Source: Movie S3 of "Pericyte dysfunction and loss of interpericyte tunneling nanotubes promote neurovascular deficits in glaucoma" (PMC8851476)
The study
The authors raise the pressure in one eye of adult mice by injecting magnetic microbeads into the anterior chamber, which hinders fluid outflow (ocular hypertension). They then use two-photon microscopy in the living, anaesthetised animal to examine retinal capillaries, pericytes and neurons. Control eyes receive a saline injection.

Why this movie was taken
It is one of a set used to measure blood flow in single capillaries, in sham eyes and at 2 and 3 weeks of ocular hypertension. This one is from an eye at 3 weeks (label "3 weeks"). Green is a fluorescent dye injected into the bloodstream, probably FITC-dextran, which fills the plasma. Red blood cells do not take it up and appear as dark shadows. The red number is a running count, added by the authors, of red blood cells flowing through the capillary. The printed clock runs from 0.0 to 4.7 s; temporal resolution 40 frames per second. Scale bar 5 µm. Single panel; the exact mouse line is not stated.

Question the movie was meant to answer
How many red blood cells pass through this single capillary per second, for comparison with the other conditions?

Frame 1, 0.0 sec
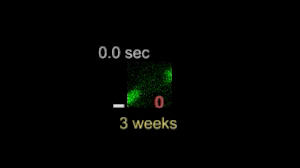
The system is a single retinal capillary in a living mouse eye, a tube of endothelium wrapped by pericytes and so narrow that red blood cells deform and pass through in single file, separated by plugs of plasma. Neither wall cell is labelled here; only the plasma carries dye, and each red cell shows as a gap because its membrane excludes the dye. Retinal neurons depend on this traffic for oxygen, and the number of cells delivered per second depends on driving pressure, resistance along the path, including pericyte tone, and how red cells divide at upstream branches. The count will probe that delivery after three weeks of raised eye pressure, which could lower perfusion by compressing vessels or by altering pericyte control.

At this instant the capillary holds plasma at both ends of the visible segment, running obliquely across the field, while the stretch between is nearly free of dye. That gap spans roughly 13 µm, longer than a mouse red cell at rest (about 6 µm), so it probably contains a stretched cell or two or more in close succession. A constriction or a dip out of the focal plane could also darken it; returning plasma would argue against a fixed cause. The count is zero, and one frame cannot show flow or its direction.

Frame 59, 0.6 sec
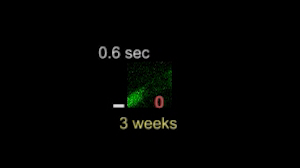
Flow through this capillary has almost stopped: no red cell completes a passage in 0.6 s, and the count stays at zero. In healthy capillaries red cells typically travel hundreds of micrometres per second, so the same dark stretch should have cleared many times over. Instead it persists between the two plasma columns. The larger column lengthens by only 1–2 µm into the gap, while the plasma at the opposite end recedes and dims. If that is flow, the column is creeping at a few micrometres per second. But the vessel outline also shifts slightly sideways, so tissue drift or a focus change could explain part or all of it, and direction remains unproven.

The persistent gap probably holds one or more lodged or barely moving red cells. A narrowed lumen, perhaps from pericyte contraction or pressure-related compression, could hold them, as could weak driving pressure or a block elsewhere. Because plasma has not returned, a fixed constriction or out-of-focus segment also remains possible.

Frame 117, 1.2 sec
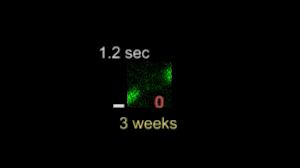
The capillary is still stalled: no red cell completes a passage, the count remains zero, and the dye-free stretch stays about 12–14 µm long. What changes is the view of the vessel. The plasma at both ends dims together, with the larger column falling to a little over half its starting brightness between about 0.7 and 1.0 s, while the vessel sits roughly 1–1.5 µm to one side. From about 1.0 to 1.2 s it swings back and brightens, and both plasma ends shift along the axis by about 1–3 µm, which nearly restores the starting arrangement.

This reversal weakens the earlier suggestion of a slow creep in one direction. Because the dye signal recovers with no fresh plasma delivered, movement of the retina through the focal plane, probably with breathing, explains it better than bleaching or loss of dye. A small back-and-forth movement of the blood column around a blockage could add to it. Either way, there is no net delivery of red cells here. The constant gap fits lodged cells moving as a unit, but also a fixed narrowing or an out-of-focus segment, because plasma has still not filled it.

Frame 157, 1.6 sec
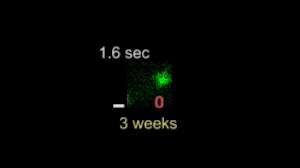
The blood column begins to move along the capillary, and it does so abruptly. Until about 1.4 s both plasma columns stay nearly in place. They then start to slide, and most of the shift comes just before 1.6 s: the larger column withdraws almost completely from the field while plasma at the opposite end advances about 4 µm into lumen that was dark. Because the dye-free stretch keeps its length of roughly 13 µm, its contents probably move as one train of red cells, carried toward the end where the larger column sat.

This weakens the earlier idea of a fixed narrowing or out-of-focus segment as the cause of the gap. The final step reaches tens of micrometres per second, so a pressure change, a relaxing constriction or an obstruction giving way elsewhere could have released the column. The shift follows the vessel's axis and exceeds the earlier wobble, but tissue movement along that axis remains possible. The count is still zero.

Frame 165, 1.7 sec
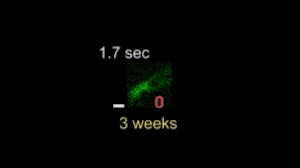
Flow has resumed in this capillary, and the blood column now runs one way, toward the end where the larger plasma column used to sit. The plasma plug behind the dark stretch slides about 13 µm along the lumen in less than a tenth of a second, its steps lengthening until it reaches about 200 µm/s. That is still slow: red cells in rat retinal capillaries average about 1,000 µm/s or more (PMC10622421). Plasma now fills lumen that stayed dark during the stall, which rules out a complete fixed block or an out-of-focus segment as the cause of the gap; it was probably a stalled train of red cells, now swept out. A partial narrowing that cells can squeeze through remains possible.

Behind the plug, dye thins to two faint rims around a dark core. This is probably the next red cell, its front pushing into the plasma while a thin plasma sleeve lubricates the wall, although a nearby branch could also create the forked outline. The count is still zero, so the authors have not scored the departing train. The cause of release is not visible; the restriction may have eased elsewhere.

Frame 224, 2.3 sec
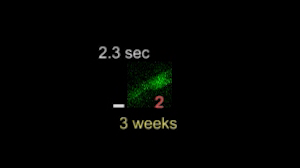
This capillary moves blood in a stop-and-go rhythm, so release did not restore steady flow. The plasma plug seen at 1.7 s slides on to the downstream end, and the next dark stretch, about 14 µm long, fills the lumen behind it. The column then halts for about 0.35 s, with its plasma ends shifting only a micrometre or two as the vessel again moves sideways and dims. From about 2.1 s it accelerates from roughly 50 to over 200 µm/s and leaves. A third dark stretch then crosses within a few hundredths of a second, at several hundred µm/s, and fresh plasma follows it by 2.3 s.

The second stretch stopped with its leading edge within about 1 µm of where the first one sat, close to a place where plasma now looks thin and dim. Two stalls at the same place suggest a partial narrowing that resists entering cells, although weak driving pressure or an intermittent block elsewhere could also act, and the third stretch passed freely.

The count reaches 1 by 1.8 s and 2 by 2.3 s, each time as plasma closes off a newly arrived dark stretch, so the train that left first was probably never scored. That is under one per second, against about 10–160 in mouse retinal capillaries under control conditions (PMC10266089). As each gap scores once, it may hide several cells.

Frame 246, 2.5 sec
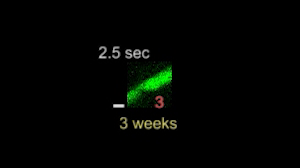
Flow continues through this interval, in surges. The faint plasma plug slides to the downstream end early on, probably at 400 µm/s or more, and a new dark stretch of about 10–11 µm follows it. The front of that stretch slows abruptly just past the thin place, then creeps a few micrometres at roughly 30–50 µm/s while the stretch keeps its length. It then accelerates past 100 µm/s and is swept out by a long plasma column entering from upstream. This gap probably contains one elongated red cell or a tightly packed group, and brings the count to 3 as plasma closes in behind it. Slowing at the same place as the two earlier stalls fits a local resistance there, though fluctuating driving pressure could also produce it.

Plasma now spans the visible segment, so the capillary is perfused but briefly carries few or no red cells, and so little oxygen. The plasma thins at nearly the same place as at 2.3 s: a passing cell's plasma film could explain this, as could a partial lumen narrowing, perhaps at a pericyte, although no pericyte is visible here.

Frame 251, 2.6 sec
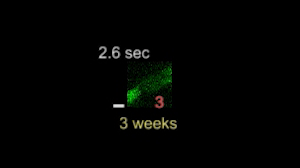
Flow through this capillary continues and speeds up, as the next red cell or short train enters behind the plasma plug. The plug's trailing edge first moves about 5 µm downstream, then another 10–12 µm in a single step, leaving plasma only at the downstream end. At 40 frames per second, that last step means several hundred µm/s, within the range of healthy capillaries, so this vessel can still carry fast flow between its stalls. That favours intermittent drive or resistance over permanent closure.

The dark stretch now spans at least 12 µm. Faint dye along it, with two rims at its upstream end, probably marks a plasma sleeve around the cell. The count stays at 3 because plasma has not yet closed in behind the cell, which is when earlier stretches were scored.

The thin place stayed put as the plug's rear first advanced, which weakens my suggestion at 2.5 s of a passing cell's film and favours a partial narrowing or slight focal dip; no pericyte is visible to assign it to.

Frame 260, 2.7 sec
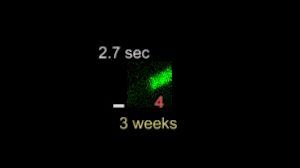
The capillary slows almost as soon as it speeds up, then surges again, so the stop-and-go drive continues within a tenth of a second. Fresh plasma enters from upstream and closes off the dark stretch at about 12–13 µm. For most of the interval the whole column creeps at roughly 25–60 µm/s, with the downstream plug shrinking as the upstream one grows. In the last step the new plasma front jumps about 5–6 µm, over 200 µm/s. The stretch keeps its length during the creep, so it is probably one elongated red cell or a tight train moving as a unit. It slows as its front comes just past the thin place, as the stretch before it did, so a local resistance there may contribute as much as changing drive.

The two faint rims seen at 2.6 s join the arriving plasma, which supports plasma around or behind the cell's tail, perhaps in a concave rear as in parachute-shaped red cells elsewhere.

The count reaches 4 when the trailing plasma appears, while the cell is still in view, as for the earlier stretches.

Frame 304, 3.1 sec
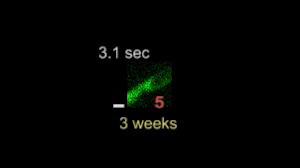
The capillary now delivers red cells more regularly, with no stall evident, but still sparsely. Plasma fills the visible segment from just after 2.7 to 2.9 s, and because no cell edge is in view, I cannot tell whether it flows or pauses. A red cell, or tight group, then enters from upstream. By 3.0 s plasma has followed it at least 15 µm along the lumen, at about 400 µm/s, and the count has become 5. Plasma spans the segment again before the next dark stretch enters by 3.1 s.

Three cells have been scored since 2.3 s, roughly four per second. Delivery here may be limited as much by the plasma between cells as by speed, perhaps because upstream branches send this vessel few cells.

Faint rims accompany both arrivals and disappear when plasma fills the lumen, favouring a plasma sleeve over the branch suggested at 1.7 s. The thin place stays put as cells come and go: plasma there is about 3.4 µm wide, against nearly 5 µm upstream and 4.4 µm downstream, and about half as bright as upstream. A partial narrowing or a focal dip fits. The latest cell to leave crossed it within about two exposures, so it does not delay every cell.

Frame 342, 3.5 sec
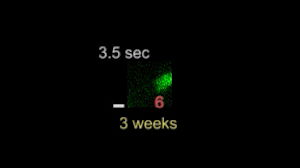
The capillary stalls a third time, for about 0.3 s, and then releases. The dark stretch that had just entered advances about 7 µm in one step and plasma closes in behind it at 3.2 s, bringing the count to 6. The red cell or tight train, spanning about 13 µm, then sits almost still until 3.5 s. In the last steps the upstream plasma front advances about 6 µm, at over 100 µm/s, and the downstream plug leaves.

During the stall both plasma ends dim and the upstream one shrinks by about 1–2 µm as the vessel drifts roughly 1 µm sideways. The same dimming reversed in the first stall without any flow, so this is more likely retinal movement through focus than bleaching or backflow. Flow restarts close to the peak of the drift, as it did near 2.15 s, so a breathing-linked change in driving pressure could play a part.

The cell's front stops just past the thin place, where the first two stalls and the slowings at 2.4 and 2.6 s also occurred. This repeated position favours a partial narrowing that resists cells as they enter, although some earlier cells passed it quickly, so drive or the size of each cell group probably matters too. The more regular delivery I described at 3.1 s was therefore brief. Six cells in 3.5 s is under two per second.

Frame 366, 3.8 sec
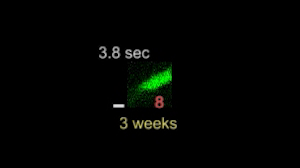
Release from the third stall gives the capillary its fastest delivery so far: two red cells, or tight groups, are scored within about 0.1 s, raising the count from 6 to 8. Plasma first spreads downstream past the thin place, then gives way to a dim, partly filled lumen as the next cell enters. Plasma closes in behind this cell at about 13 µm (count 7). A short plasma plug then crosses about 14 µm, probably at 300 µm/s or more. Another stretch of about 13 µm follows, and a long plasma column pushes it downstream (count 8).

With plugs this short, the cells are more closely spaced than before, so delivery varies with cell spacing as well as speed. They may have queued upstream during the stall, although uneven splitting at branches could also bunch them.

Both cells lose speed as their fronts pass the thin place, to roughly 100–160 µm/s after a faster approach, but neither stops. If a narrowing is there, it slows cells without always holding them, so drive or the size of each cell group probably decides which ones stall. The brighter incoming plasma fits restored focus as the sideways drift of the vessel reverses. The average is still only about two cells per second.

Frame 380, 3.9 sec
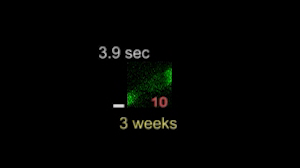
The capillary keeps up its burst of flow: two more red cells or tight groups pass in little over a tenth of a second, taking the count from 8 to 10. The plasma column first reaches the downstream end, then dims from its upstream side as the next cell enters. Plasma closes behind that cell, leaving a gap of about 11 µm (count 9). A second short plug moves downstream, and a gap of about 14 µm follows (count 10). The dim dye along the lumen is probably a plasma sleeve, or smear from a cell moving several micrometres during one exposure, so gap lengths are approximate here.

Four counts since about 3.5 s amount to roughly ten per second, against an average of 2.6. The sustained run fits cells queued during the stall, though uneven branching could also group them. It shows that this lumen, thin place included, can carry much more traffic than its average. A partial narrowing there would therefore have to act together with a changing drive, or with differences between cell groups, to limit delivery.

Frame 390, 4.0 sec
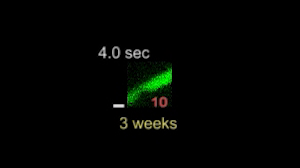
The burst of red cells gives way to a long plasma column, so fast flow carries little oxygen for the moment. The cell or tight group already scored as 10 moves out of the downstream end, and plasma follows, its front advancing about 9 µm in what is probably one exposure. That is roughly 350 µm/s, inside the range of about 200–3,700 µm/s reported for deep-layer retinal vessels in rats but toward its low end (PMC10622421). In the next step plasma reaches the downstream end, at a similar speed or faster. No new cell enters and the count stays at 10, so the plasma is now at least 20 µm long, far longer than the plugs within the burst.

The return of wide spacing fits a queue that formed during the stall and has now emptied, though uneven splitting upstream remains possible. Plasma fills the thin place but stays slimmer and dimmer there and beyond, consistent with a partial narrowing or a vessel dipping out of focus. With the segment full of plasma, continuing flow cannot be told from a pause.

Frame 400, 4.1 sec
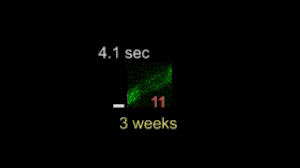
The capillary receives its next red cell, or tight group, after a plasma-only interval, so its flow is still fast but oxygen delivery is sparse. For most of this tenth of a second plasma spans the segment with no cell edge in view, so I cannot tell moving plasma from a brief pause. A dark front then enters from upstream with faint rims around it. In the last step, probably one exposure, the plasma's trailing edge moves roughly 11 µm downstream. That suggests 400 µm/s or more, well within the healthy capillary range.

Dim plasma now closes the gap at about 11–12 µm, and the count reaches 11, an average of 2.7 per second. Dye inside the gap fits a plasma sleeve, or smear from rapid movement.

The cell's front arrives at the thin place fast, so the lumen upstream of it offers little hindrance; whether the cell is delayed there cannot be judged from its arrival alone. Plasma beyond it stays clearly dimmer than the upstream plasma was, consistent with a narrower or deeper segment.

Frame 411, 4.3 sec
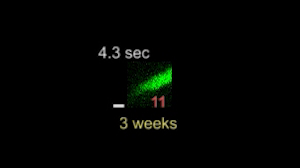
The capillary slows sharply, then surges again without a full stall, carrying the already scored cell or tight group 11 toward the exit. After the jump at 4.1 s, the dark stretch creeps by about 1–2 µm per exposure. The plasma front behind it then takes steps of roughly 2, 4 and 7 µm, reaching over 200 µm/s. The gap holds about 12–13 µm while both ends are in view, so its contents move as a unit. The slowing comes as the cell's front passes just beyond the thin place, as in all three stalls, which again fits extra resistance while a cell enters a narrowing. The heartbeat could contribute, at the four to five cycles per second reported for anaesthetised mice (PMC8842443), but one slow-then-fast step of about 0.1 s cannot show it.

Faint dye and rims persist beside the cell during the creep, favouring a plasma sleeve over the motion smear I allowed at 4.1 s.

Plasma now extends about 15 µm, bright and tapering near the thin place. No new red cell follows, so the count stays at 11, about 2.6 per second, and delivery is again diluted by plasma.

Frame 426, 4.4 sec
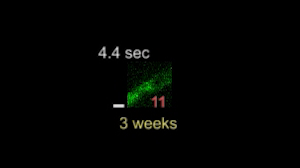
The capillary takes in its next red cell, or tight group, after another plasma-only stretch, so its oxygen supply remains intermittent. Plasma first runs on past the thin place to the downstream end, its front covering at least 4 µm in probably one exposure (over 150 µm/s). For nearly a tenth of a second no edge is visible, so flow cannot be judged. The plasma's rear then moves downstream in lengthening steps of roughly 3 and 5 µm, accelerating to about 200 µm/s or more.

The entering dark stretch is at least 8 µm long, with faint rims beside it that fit a plasma sleeve. Because no trailing plasma has closed it off, the count stays at 11, or 2.5 per second. As before, the cell's front moves fast through the lumen upstream of the thin place. With flow hidden while plasma fills the segment, this single acceleration cannot separate a heartbeat pulse from irregular upstream drive.

The thin place still tapers while full of plasma, as a partial narrowing or focal dip would. The remaining plasma dims overall, probably from focus or motion smear rather than dye loss.

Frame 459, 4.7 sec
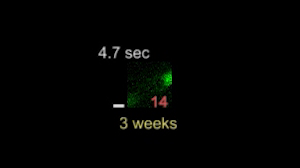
The capillary ends the movie in another short burst, with three red cells or tight groups scored in about 0.3 s. Plasma closes in behind the cell entering at 4.4 s, leaving a gap of about 13 µm (count 12). The column nearly stops for about 0.1 s, until just before 4.6 s, with the cell's front again just past the thin place, while the vessel drifts sideways and dims. It then surges: the upstream plasma front advances about 4–5 µm and then 9 µm, and plasma soon fills the segment. Another dark stretch crosses quickly, with plasma behind it (count 13). That plasma plug passes mid-segment just after 4.7 s, moving about 10 µm per exposure or some 400 µm/s, and one more dark stretch is closed off behind it (count 14).

The hesitation follows the one near 4.2 s by about 0.3 s, longer than a heartbeat of 0.20–0.25 s in anaesthetised mice (PMC8842443), so its repeated position fits a local resistance better than a regular pulse. No long stall precedes the burst, which weakens my suggestion at 3.8 s that bunching needs a queue; uneven splitting upstream may suffice.

The final rate is about 3 per second, although tight groups may hide extra cells. Fast passages within a low average point to resistance that varies from cell to cell, unsteady drive, or both. A narrowing is not proven, and pericyte involvement cannot be judged here.

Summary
A retinal capillary delivers oxygen by passing deformed red cells in single file between plasma plugs, so supply depends on both their speed and their spacing. Here, in an eye after three weeks of raised pressure, that traffic was intermittent. From 0.0 to about 1.4 s the column was stalled, with one dark stretch of about 13 µm held between two plasma ends while the vessel swayed and dimmed. It began to slide by 1.6 s, and by 1.7 s plasma filled lumen that had been dark, which showed that the lumen was open. Flow then ran one way but halted again around 1.8–2.1 s and 3.2–3.5 s, and nearly stopped at 4.5 s. Between stalls, steps reached 300–450 µm/s, toward the low end of speeds reported for rat retinal capillaries (PMC10622421). A burst took the count from 6 to 10 by 3.9 s, a long plasma column followed at 4.0 s, and another burst ended the movie at 14. Each stall and clear slowing came with a cell's front just past one thin place in the plasma, so a partial narrowing there is probably involved, together with a varying drive. Neither is directly shown.

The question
The movie gives a clear count for this capillary: 14 red cells in 4.7 s, or about 3 per second. The running count supports this, at 0 at 1.7 s, 5 at 3.1 s, 10 at 4.0 s and 14 at 4.7 s. The mean hides wide variation: none for the first 1.7 s, about 4.7 per second afterwards, and roughly 10 per second in the burst near 3.9 s. Each score came as plasma closed off a newly arrived dark stretch, so the train already in view at the start was probably not scored. The companion examples reach 13 in 1.0 s in the sham eye and 7 in 1.0 s at two weeks, so this capillary is the slowest of the three, in line with the decrease the authors state. Each example is one capillary, so they cannot by themselves show that pressure caused the low flux. Absolute numbers are less certain: a dark stretch scores once however many cells it holds, and a cell faster than about 0.8 mm/s could cross the 21 µm segment between exposures. Other methods find about 10–160 (PMC10266089) or on average about 100 cells per second (PMC8842443) in normal mouse retinal capillaries.

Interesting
1. Cells slow at one place. Fronts crossed the upstream lumen at about 200 µm/s or more, and nearly all slow steps came with the front 4–10 µm from the downstream end, at or just past the thin place. Plasma there is about 3.4 µm wide, against nearly 5 µm upstream. This fits entry into a partial narrowing, perhaps at a pericyte, though a focal dip could also thin the plasma and some cells pass with little delay. I am confident of the position, less of the cause. A z-stack with labelled pericytes would test it. In a companion movie a pericyte-associated arrest develops over minutes, far slower than these on-off steps.

2. Most dark stretches span 11–15 µm, about twice a resting mouse red cell. A mouse red cell of roughly 50 µm³ would fill only 3–4 µm of a lumen this wide, so they are probably tight groups or cells with much unseen plasma around them, and flux may be underestimated. Sparse labelling of red cells with faster line scans would show how many each holds.

3. The vessel sways about 1.5 µm sideways and dims every 1.1–1.5 s, probably with breathing. The last three halts ended near a peak of this sway, but the first did not. Breathing may modulate the driving pressure, or this may be chance; breathing and ECG traces over a longer recording would tell.

